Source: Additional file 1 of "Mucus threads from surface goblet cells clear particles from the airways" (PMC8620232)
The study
The authors use live airway explants from newborn wild-type and CFTR-deficient piglets and from weaned pigs, with video microscopy and electron microscopy, plus bronchoscopy in living pigs, to study where different airway mucus structures come from and how they behave on the surface.

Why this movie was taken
It is part of the basic description of mucus bundles, the mucus made by submucosal glands. The inner surface of an explanted trachea from a weaned wild-type pig is filmed at low magnification through a stereo microscope, apparently in white light with a colour camera. Alcian blue, a cationic dye, stains mucus bundles blue; the mucus is otherwise transparent. The opened tissue is pinned in a dish, kept moist with a little buffer at 37 °C and tilted 20 degrees with the head end uppermost, so most fluid drains off. Single panel, covering 0–5 min of the recording, played at 16× speed. A second movie shows the same trachea later. No clock or scale bar is visible; the direction of the head end in the frame is not stated.

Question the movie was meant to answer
What do the stained mucus bundles on the airway surface do over five minutes, in position, shape and arrangement?

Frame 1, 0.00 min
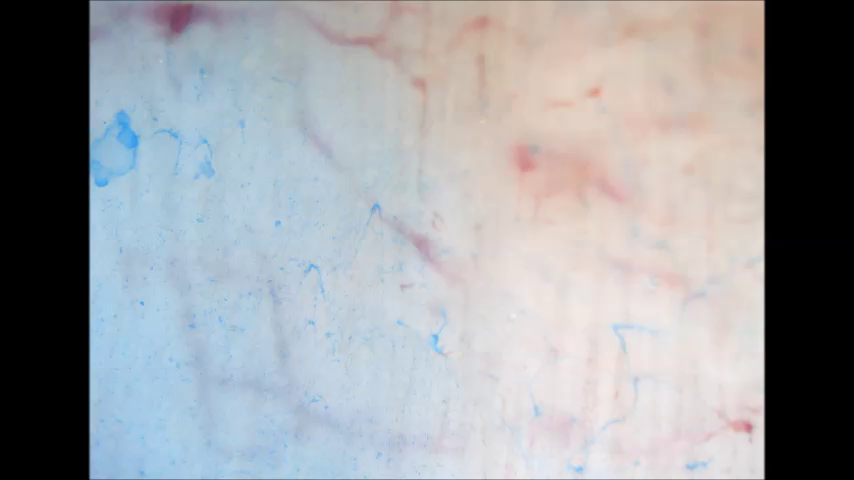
The inner lining of the trachea is a ciliated epithelium whose job is to carry mucus and trapped particles toward the larynx. In pig airways, submucosal glands secrete mucus rich in the gel-forming mucin MUC5B, which leaves the gland ducts as long bundles; surface goblet cells add mainly MUC5AC. CFTR-dependent chloride and bicarbonate secretion helps these mucins hydrate, unfold and detach. Alcian blue binds their negatively charged sugars, so it marks the bundles over otherwise transparent mucus. The recording tests whether cilia carry the bundles, and whether they stretch, join or stay anchored as they go.

At the start, the surface carries scattered mucus rather than a continuous stained blanket: thin strands, many small flecks, and one large ring-like mass at the edge of the field. Blurred vessels branch in the tissue beneath. Several strands are bent into hooks or inverted Vs, with their arms roughly parallel to the fine streaks along the mucosa. That suggests uneven drag: either cilia pull a strand forward at its bend while the ends trail, or the bend is held, perhaps at a gland opening, while the ends are swept away. These imply opposite transport directions, and a single frame cannot separate them or show that anything is moving.

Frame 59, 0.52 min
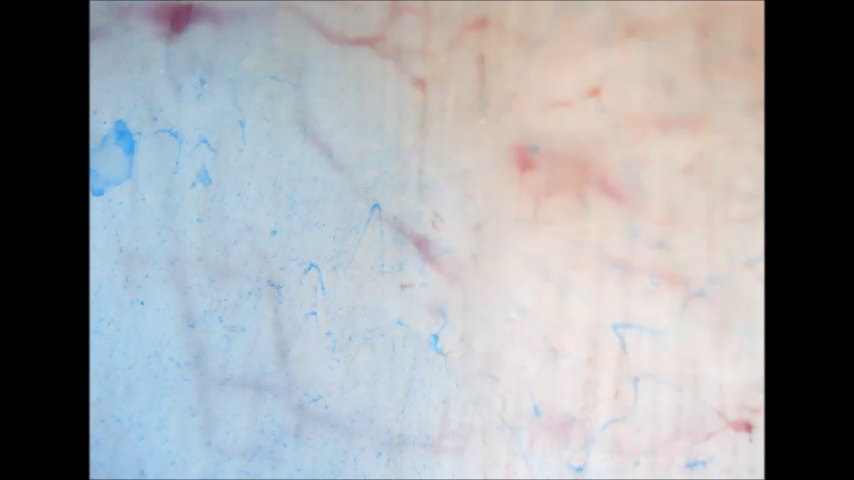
The ciliated surface already carries mucus in two opposite directions, while other strands stay held. The ring-like mass, a clump beside it and a rounded fleck creep steadily the same way, toward the side where the arms of the hooked strands point; I call this downstream only as a label. Over the same half-minute the bend of a small arch climbs about as far the other way, toward the hook just upstream of it. Vessels, the bends of the main inverted Vs and some flecks stay put, so the whole tissue is not drifting. Neither reading in the first note is enough alone: most bends are held, but at least one is drawn forward. What holds the others is not visible; mucus still attached at a gland duct or to surface goblet-cell mucus are both plausible.

Beside the ring, the clump slips downstream from an arched strand, and a gap opens between them while the strand remains as an inverted V. The link between them has probably stretched thin or broken. Cilia are a likely motor, but with the head end unmarked, drainage down the tilt could drive one of the two directions. The movement is slow and local, consistent with mucus that is partly restrained.

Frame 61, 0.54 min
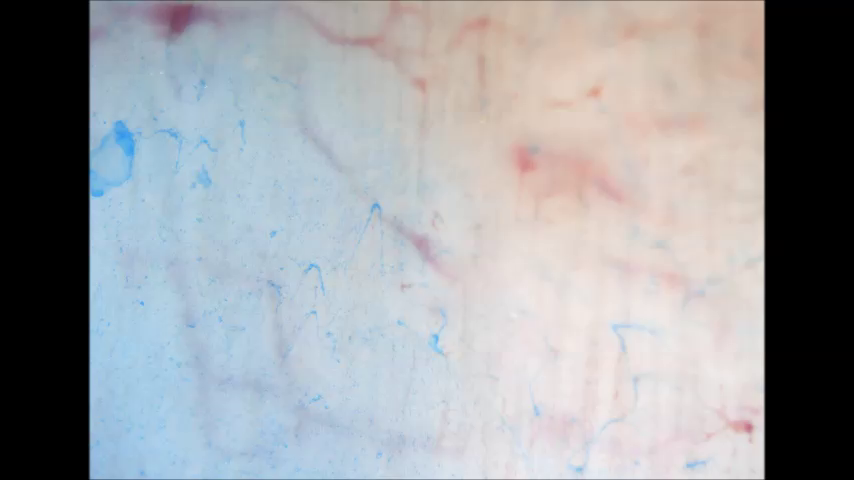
The mucus did not visibly rearrange over this interval of about one second. The ring-like mass, the clump beside it and the rounded fleck downstream hold their positions within the flicker between frames, and the hooked strands keep their bends and arms. Airway cilia typically beat around ten times a second or faster, so if these are active they probably completed a dozen or so strokes without displacing the bundles measurably. That fits the slow creep already noted and argues against a sudden release or recoil here, but one second is too short to separate held mucus from slowly carried mucus.

A faint thread seems to join the ring to the neighbouring hooked strand. It is easier to see now, but fine detail sharpens across the field, so this is probably image compression rather than newly drawn-out mucus. If the thread is real, the hooked strand could be restraining the ring.

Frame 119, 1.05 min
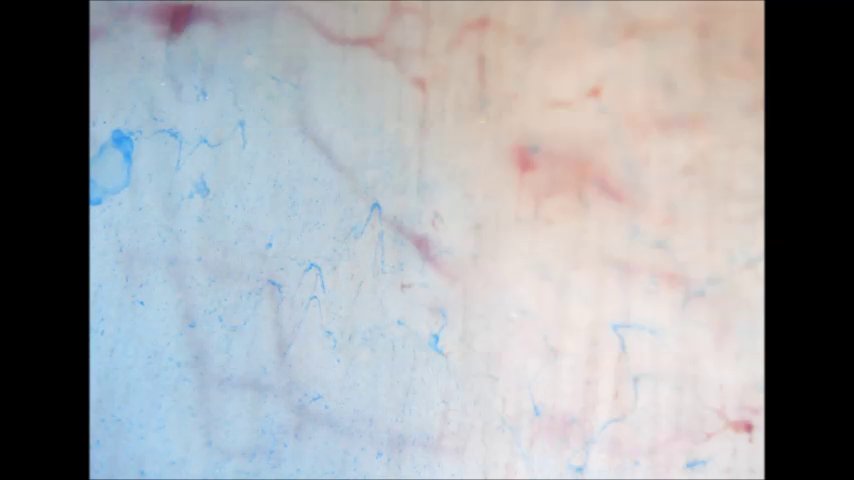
The two opposing movements persist, and the upstream one has quickened. The ring, its neighbouring clump and the rounded fleck keep creeping downstream at similar rates, while the bend of the small arched strand climbs toward the held hook just upstream, about 1.7 times as far as in the previous half-minute. Its arms trail as a longer, clearer inverted V.

This strand is being drawn forward at its bend. One possibility is that cilia pull it headward while looser mucus drains down the tilt; the other is that an unseen elastic thread from the held hook reels it in. The steady movement argues against a sudden snap-back, but without a marked head end I cannot choose.

The largest inverted V keeps its bend in place, though its nearer arm now looks thicker and clumpier, probably from mucus gathering along it. Its outer arm also fills in as a faint, narrow bend climbs beside it. Near the ring, the arched strand that lost its clump swings its freed arm outward until it almost meets the outermost hook, while its other arm meets the next hook at a sharp corner. Separate hooks are thus coming to look like one zigzag, but whether they have joined is uncertain at this image quality.

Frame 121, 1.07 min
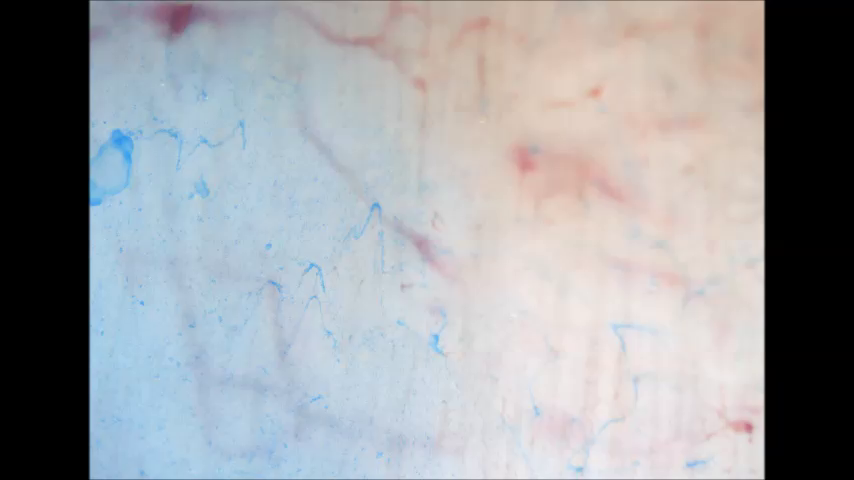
The mucus did not measurably move in this interval of about one second. The small arched strand keeps its gap from the held hook, and the ring, its neighbouring clump and the rounded fleck hold position within frame-to-frame flicker. The opposing movements seen earlier are therefore slow, with no sudden snap or recoil here.

A faint line runs between the held hook and the bend of the small arched strand in both frames, so the link I called unseen may be just visible. If it is a real mucus thread, it could be reeling the strand in, or guiding a strand that cilia push. Its tension cannot be judged without movement.

The thicker arm of the largest inverted V now resolves as a kinked strand, so its clumpiness may be folding rather than gathered mucus, as I suggested. A neighbouring hooked strand's arm also looks more continuous, but fine detail sharpens across the field, so probably no new mucus has been drawn out.

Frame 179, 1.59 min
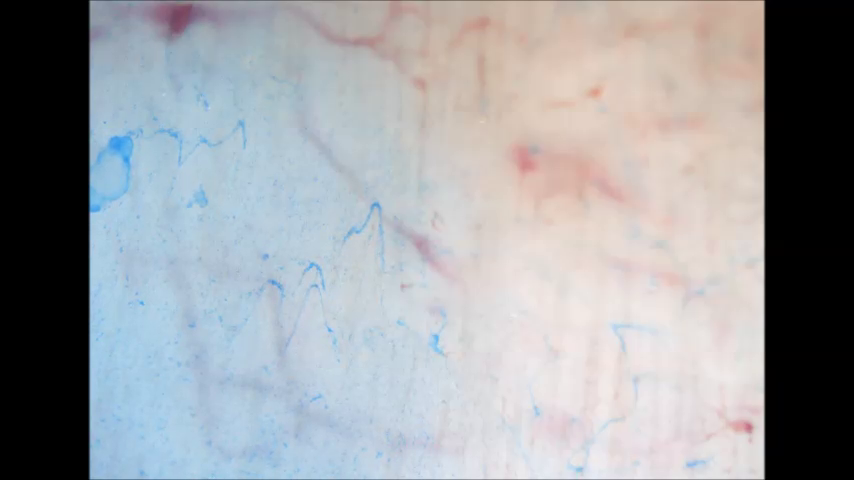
The opposing movements continue, and the mucus is now being stretched as well as carried. The small arched strand's bend advances gradually toward the held hook, closing roughly a third of the gap, while the clumps on its lower arm barely shift. The strand therefore lengthens rather than sliding as one piece. Ciliary pull or a thread at the bend, opposed by adhesion, drag or drainage on the arms, would all explain this.

The clump and rounded fleck keep creeping downstream, but the ring, which had kept pace with the clump, now covers only about 70% of its distance. That fits restraint by the neighbouring strand, which stays put, but greater drag on such a large mass would also slow it. That strand now runs continuously to the outermost hook. The largest inverted V keeps its bend while the kink in its nearer arm opens out and the arm thickens and darkens, without clearly reaching farther downstream. Folds are probably being drawn out against a fixed attachment while more mucus gathers along the arm, so both of my explanations may hold. No strand visibly breaks free, and the two flow directions remain unexplained without a marked head end.

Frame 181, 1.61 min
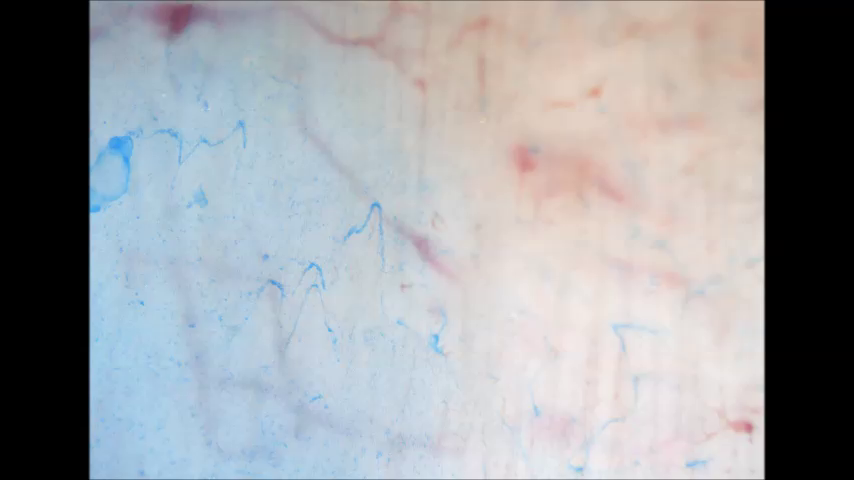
The mucus did not measurably move in this interval of about one second. The small arched strand keeps its gap from the held hook and its lower-arm clumps stay level, so the stretching reported over the previous half-minute continues too slowly to register here, with no slip, break or recoil.

The zigzag strand beside the ring shows how a bundle could carry uneven load. Its upstream arches and the sharp downstream corner between them form one continuous strand, and a faint tail trails from that corner in both frames. The arches are probably held, or pulled headward, while drag on the tail draws the corner the other way. The thread I suspected between the held hook and the small arch is not distinguishable now, which weakens that explanation without excluding it. Thin arms look crisper, but sharpening extends across the field, so this is probably compression and not new mucus.

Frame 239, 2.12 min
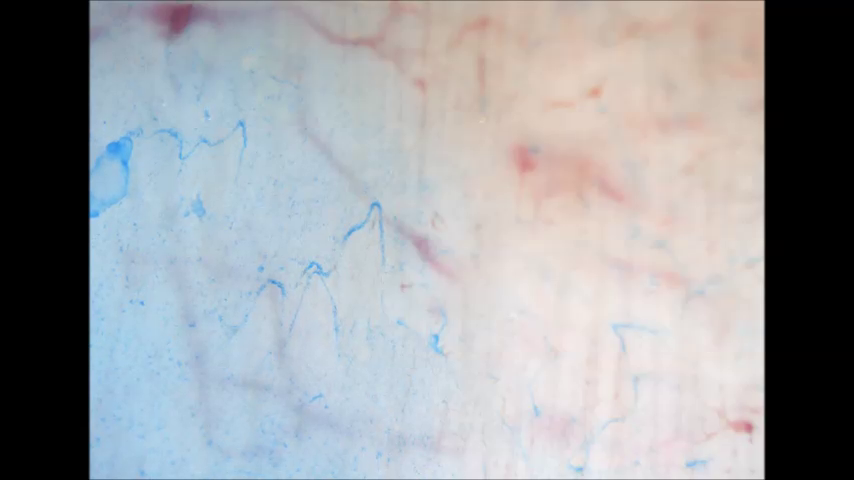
The moving mucus has now begun to rearrange a neighbouring strand. The small arched strand keeps advancing gradually, its bend almost reaching the held hook, while the lower end of its clumped arm barely shifts, so it is still stretching. At the same time the hook's nearer arm, which trailed downstream, rises and folds outward while the hook's bend stays put. Its tip now almost meets the kinked arm of the largest inverted V, with a faint line bridging them. The advancing arch may have caught and lifted this arm, or a thread from the large V may be pulling it; whether the strands have joined is uncertain.

The large V's arm has become a smoother curve, supporting the idea that folds are being drawn out under tension. Meanwhile the clump and rounded fleck still creep downstream, with the ring lagging. Loose mucus and tethered strands therefore keep responding to different forces, with ciliary pull against drainage still plausible but untested.

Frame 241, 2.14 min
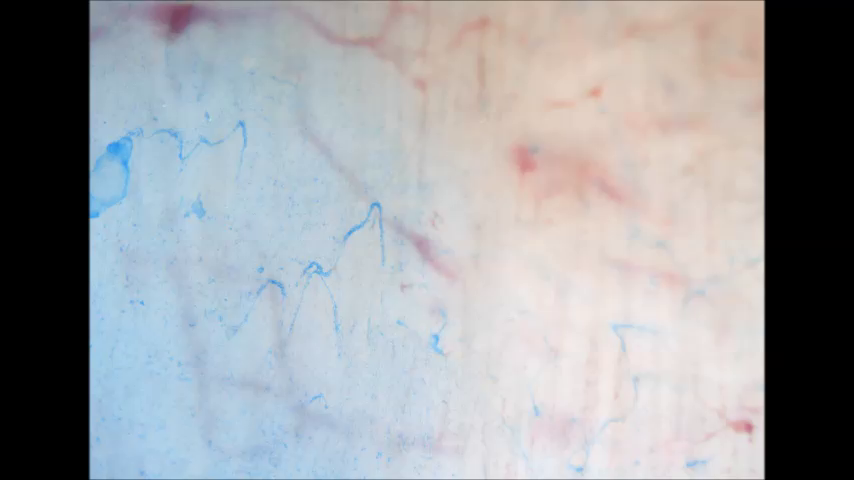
The mucus did not measurably move in this interval of about one second. The advancing arch stays just short of the held hook, the hook's lifted arm keeps its outward fold, and the ring, clump and rounded fleck hold position. The recent rearrangement is therefore gradual here, with no visible snap, recoil or break.

The faint line between the lifted arm and the large inverted V's kinked arm persists and looks more continuous. That makes a real mucus bridge more likely, through which the held V could bear some of the hook's load, but fine detail sharpens across the whole field, so it does not show that a join has just formed.

The neighbouring hooked strand's outer arm now resolves as turning back at a sharp downstream corner, like the zigzag strand beside the ring. Several "separate" hooks may thus be parts of longer bundles, held or pulled headward at some points and dragged the other way between them.

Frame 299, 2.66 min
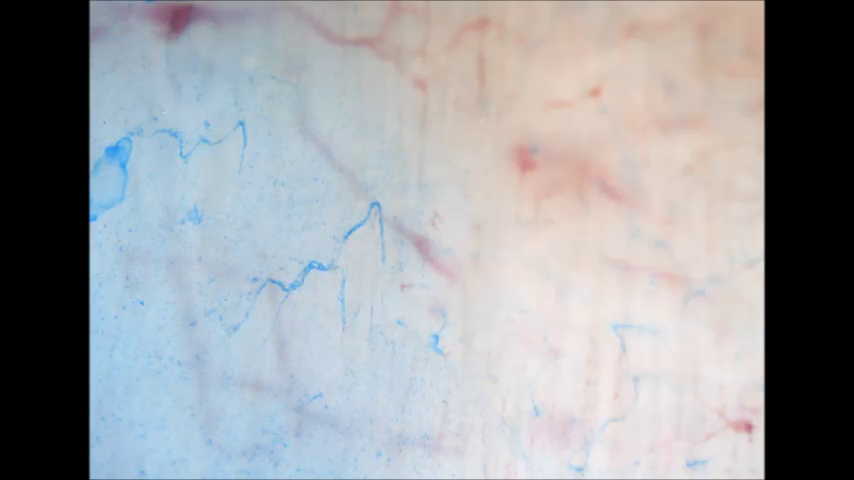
Mucus strands here are being gathered into a longer, apparently continuous bundle. A faint bend climbs upstream beside the advancing arch's inner arm, steadily at first and then faster in the last ten seconds or so. As it reaches the neighbouring hook, that arm folds up into a short, thick zigzag linking this hook to the held hook. The thickening probably reflects folding and overlap of existing mucus, not new secretion. Contact seems clear, but true adhesion is not proven.

The arch's outer arm now hangs from the lifted arm's outer end, so the arch has lost its separate shape. Neither hook's bend shifts, making them likely anchor points that catch passing strands. A second bend travelling upstream favours ciliary transport over a single thread reeling in the arch, although tension along the shortening arm could also have hastened its final rise.

Meanwhile the clump and rounded fleck keep creeping downstream, the fleck now reaching the neighbouring hook's shoulder. Drainage remains plausible for these.

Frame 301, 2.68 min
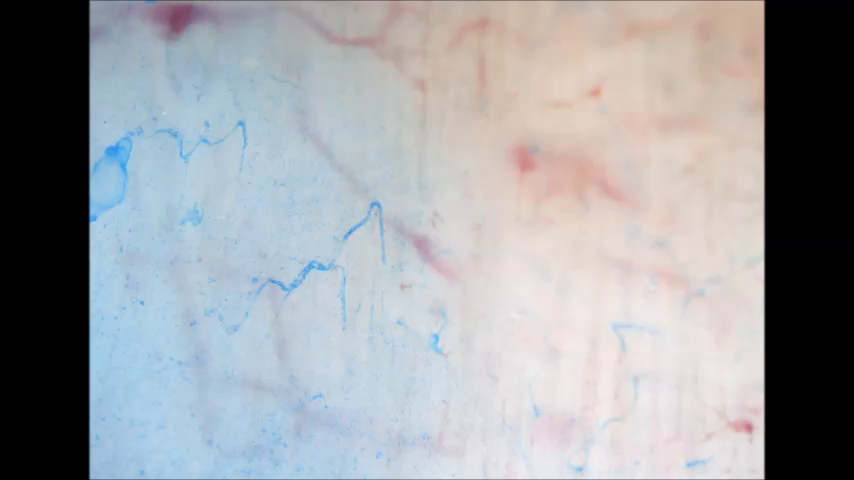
The newly gathered bundle did not measurably move in this interval of about one second. The short zigzag between the two hooks keeps its peaks and corner, and the ring, clump and small strands nearby stay within frame-to-frame flicker. The rapid folding just before this has therefore produced no immediate rebound or break. Its pull may now be balanced by the held hooks, or motion may simply be too slow to register.

The thick zigzag now looks partly doubled, with strands running side by side around small gaps. That supports folding and overlap of existing mucus, although they need not have adhered. The thin tail at its corner still points downstream, so that corner could be carrying drag from below. The arch's outer arm also looks more continuous with the bundle's outer end, supporting the shared strand described earlier, but detail sharpens across the field, so no new join is shown.

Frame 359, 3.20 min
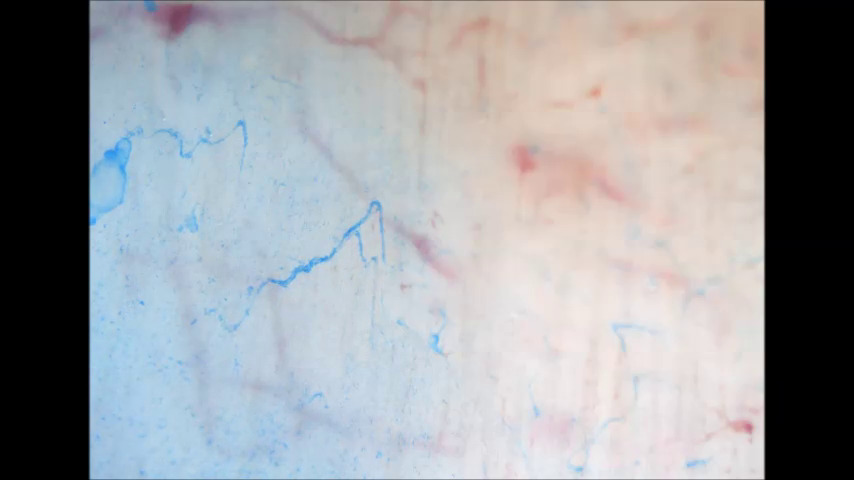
Mucus from several hooks now forms one thicker, nearly straight bundle running from the held bend of the largest inverted V to the neighbouring hook. The lifted arm merges with the V's kinked arm, then the zigzag between them flattens. Strands are probably overlapping and being drawn straight, by tension, by cilia pushing the slack upstream, or both.

The former arch's hanging arm moves upstream too, fastest early and slowing after about 3 min. It slides along the bundle and now hangs inside the V, shorter. Its previously lagging lower end is not free: it is a downstream corner, from which a fainter second limb rises to a small bend that climbs ahead of it. The corner has probably lost its grip and is being drawn up between the two limbs while the arm is absorbed into the bundle. The faint tail at the zigzag's corner is no longer distinguishable, consistent with release of downstream drag.

The V's bend stays fixed, but the held hook's bend has been smoothed out, so I can no longer infer an anchor there. A new stained mass enters the field from the upstream side, beside the dark vessel, and creeps downstream like the ring and clump, with the ring now moving about a third as far as the clump. The opposing motion remains unexplained.

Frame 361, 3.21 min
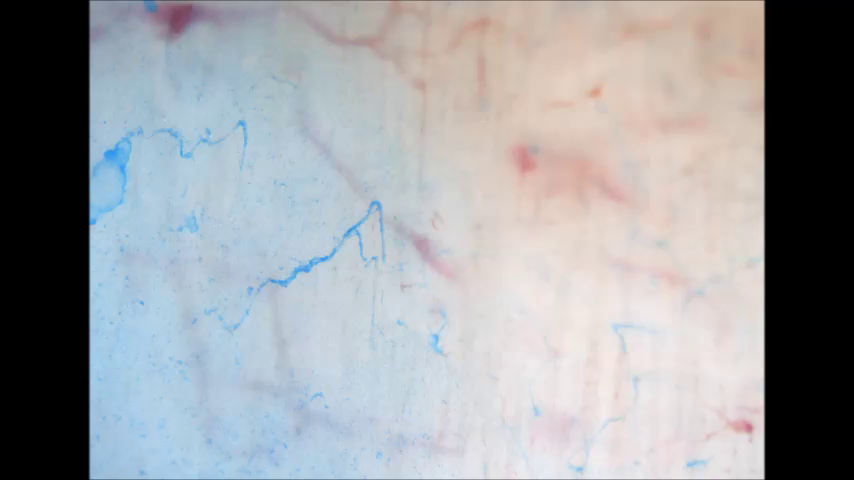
The mucus did not measurably move in this interval of about one second. The merged bundle keeps its line from the large inverted V to the neighbouring hook, the arm hanging inside the V keeps its length, and the ring and clump hold position. The straightening just before this has therefore led to no quick slip, recoil or break.

The thick stretch still looks like strands lying side by side, while beyond the neighbouring hook the mucus continues as a thin, beaded strand that dips to a downstream corner. The bundle is thus probably thick only where slack has been gathered, with unfolded mucus still trailing from it.

A faint line runs downstream in both frames, starting at the small bend beside the hanging arm's lower corner and not at the corner itself. If it is a mucus thread rather than one of the streaks along the mucosa, this bend may still be paying out or dragging a thin tether.

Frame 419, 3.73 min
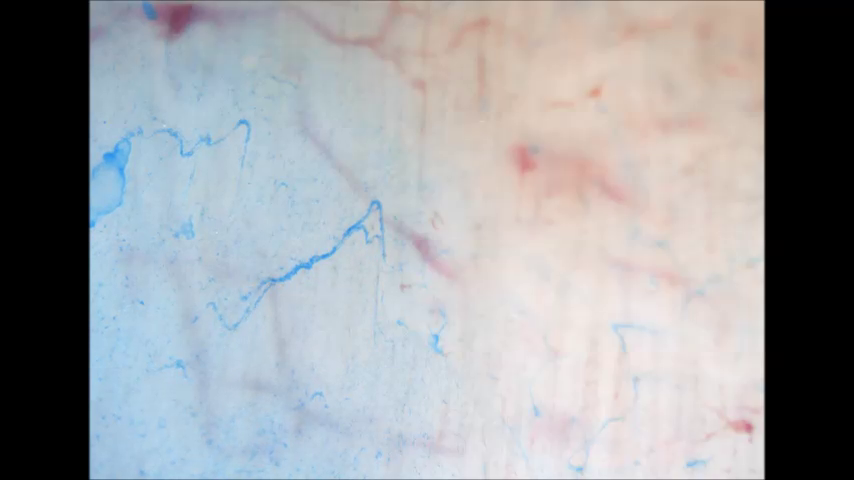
Another strand of mucus has been carried upstream and laid alongside the bundle. A faint tail trailing beside the neighbouring hook's downstream corner first bends near that corner. Its bend then climbs, fastest at about 3.5 min, and slows as it nears the thick stretch, leaving two roughly parallel strands. The bundle thus probably grows by collecting existing strands, though adhesion is unproven. This further bend travelling upstream favours cilia pushing mucus that way, although an unseen thread could still pull.

The corner stays put even though the tail no longer trails below it, so local attachment now seems likelier there than the drag from below I proposed for such corners. Farther downstream, scattered flecks draw together into a small strand at about 3.6 min, so mucus is gathering at more than one site.

Beside the ring, a fleck creeping downstream reaches the zigzag's middle arch and stops there: a held strand can also catch mucus moving the other way. The thick stretch becomes smoother and narrower, and the arm inside the V keeps shortening, consistent with slack being drawn in. The faint line below stays behind and aligns better with the V's outer arm, weakening my suggested tether. Ring, clump and rounded fleck still creep slightly downstream.

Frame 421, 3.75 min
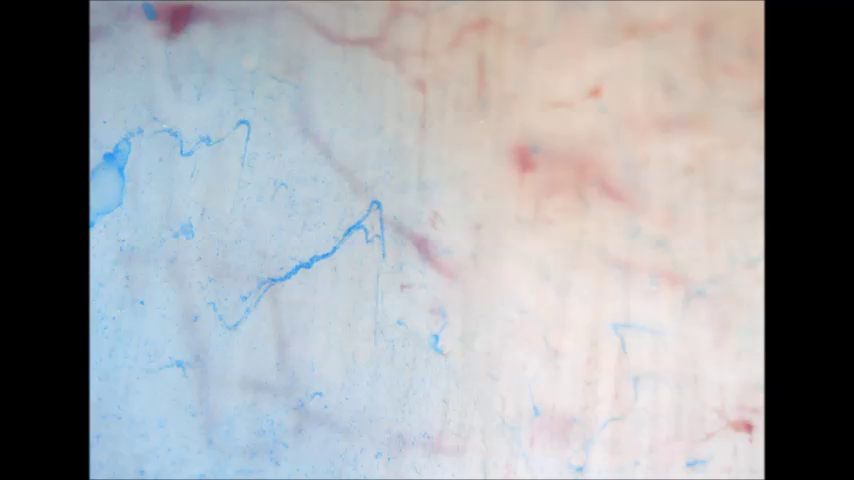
The mucus did not measurably move in this interval of about one second. The merged bundle keeps its line to the large inverted V, the newly collected strand stays beside its neighbour, and the ring, clump and short arm inside the V hold position. The recently slowed strand therefore shows no rebound or slip, as expected if cilia, drag and attachments are now nearly balanced, though slow creep would not register here.

The two strands still have a narrow gap between them before they meet at the thick stretch, so they are probably gathered together there but not yet merged along their length. Small kinks and loops persist in the thick stretch, suggesting that some slack remains folded inside it. Beside the ring, a faint streak of mucus lies just downstream of the zigzag, between its corner and its middle arch and joined to neither. It is therefore not a tail pulling on the corner, and what keeps the corner downstream of the arches is not shown. Crisper detail across the field is probably compression.

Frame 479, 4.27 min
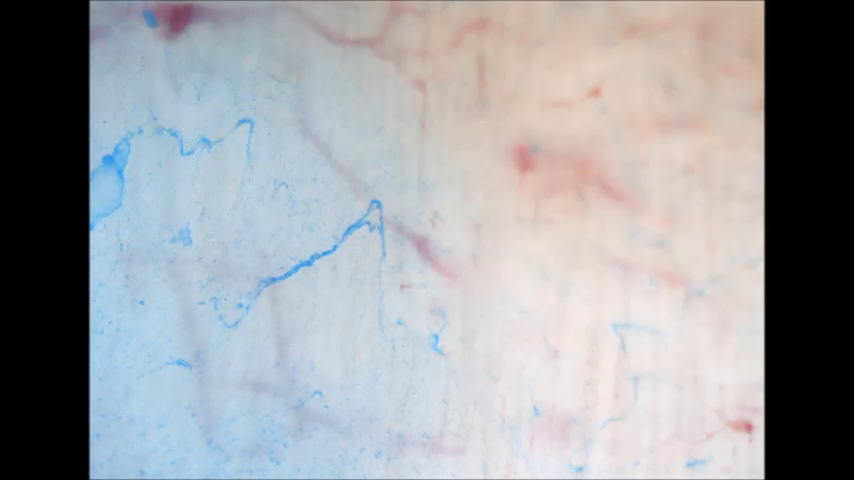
The bundle is still being tidied more than carried: slack is drawn in gradually while its outline hardly moves. The short arm hanging inside the large inverted V shrinks until it lies close against the bundle and reaches across to the V's outer arm, so the former arch has almost been absorbed. Cilia pushing the slack upstream or elastic shortening could each do this, and the V's bend still does not yield.

The faint line that lay beside the V's outer arm shifts sideways early in the interval and now reads as its continuation, bending at its downstream end. It is therefore probably mucus, a thin tail of the V, which strengthens the case against my earlier tether.

The neighbouring hook's corner and the thick stretch creep upstream by less than a third of the distance the clump covers downstream, so they are strongly restrained but not immobile. Beside the ring, the zigzag's outermost bend slides outward, so that hold is yielding, and a faint streak of mucus climbs to meet the middle arch. A fleck near the bundle's trailing end also moves upstream, while the fleck at the hook's shoulder keeps creeping down, with the ring lagging. Small flecks therefore travel both ways, so size alone does not set direction. No bundle visibly detaches.

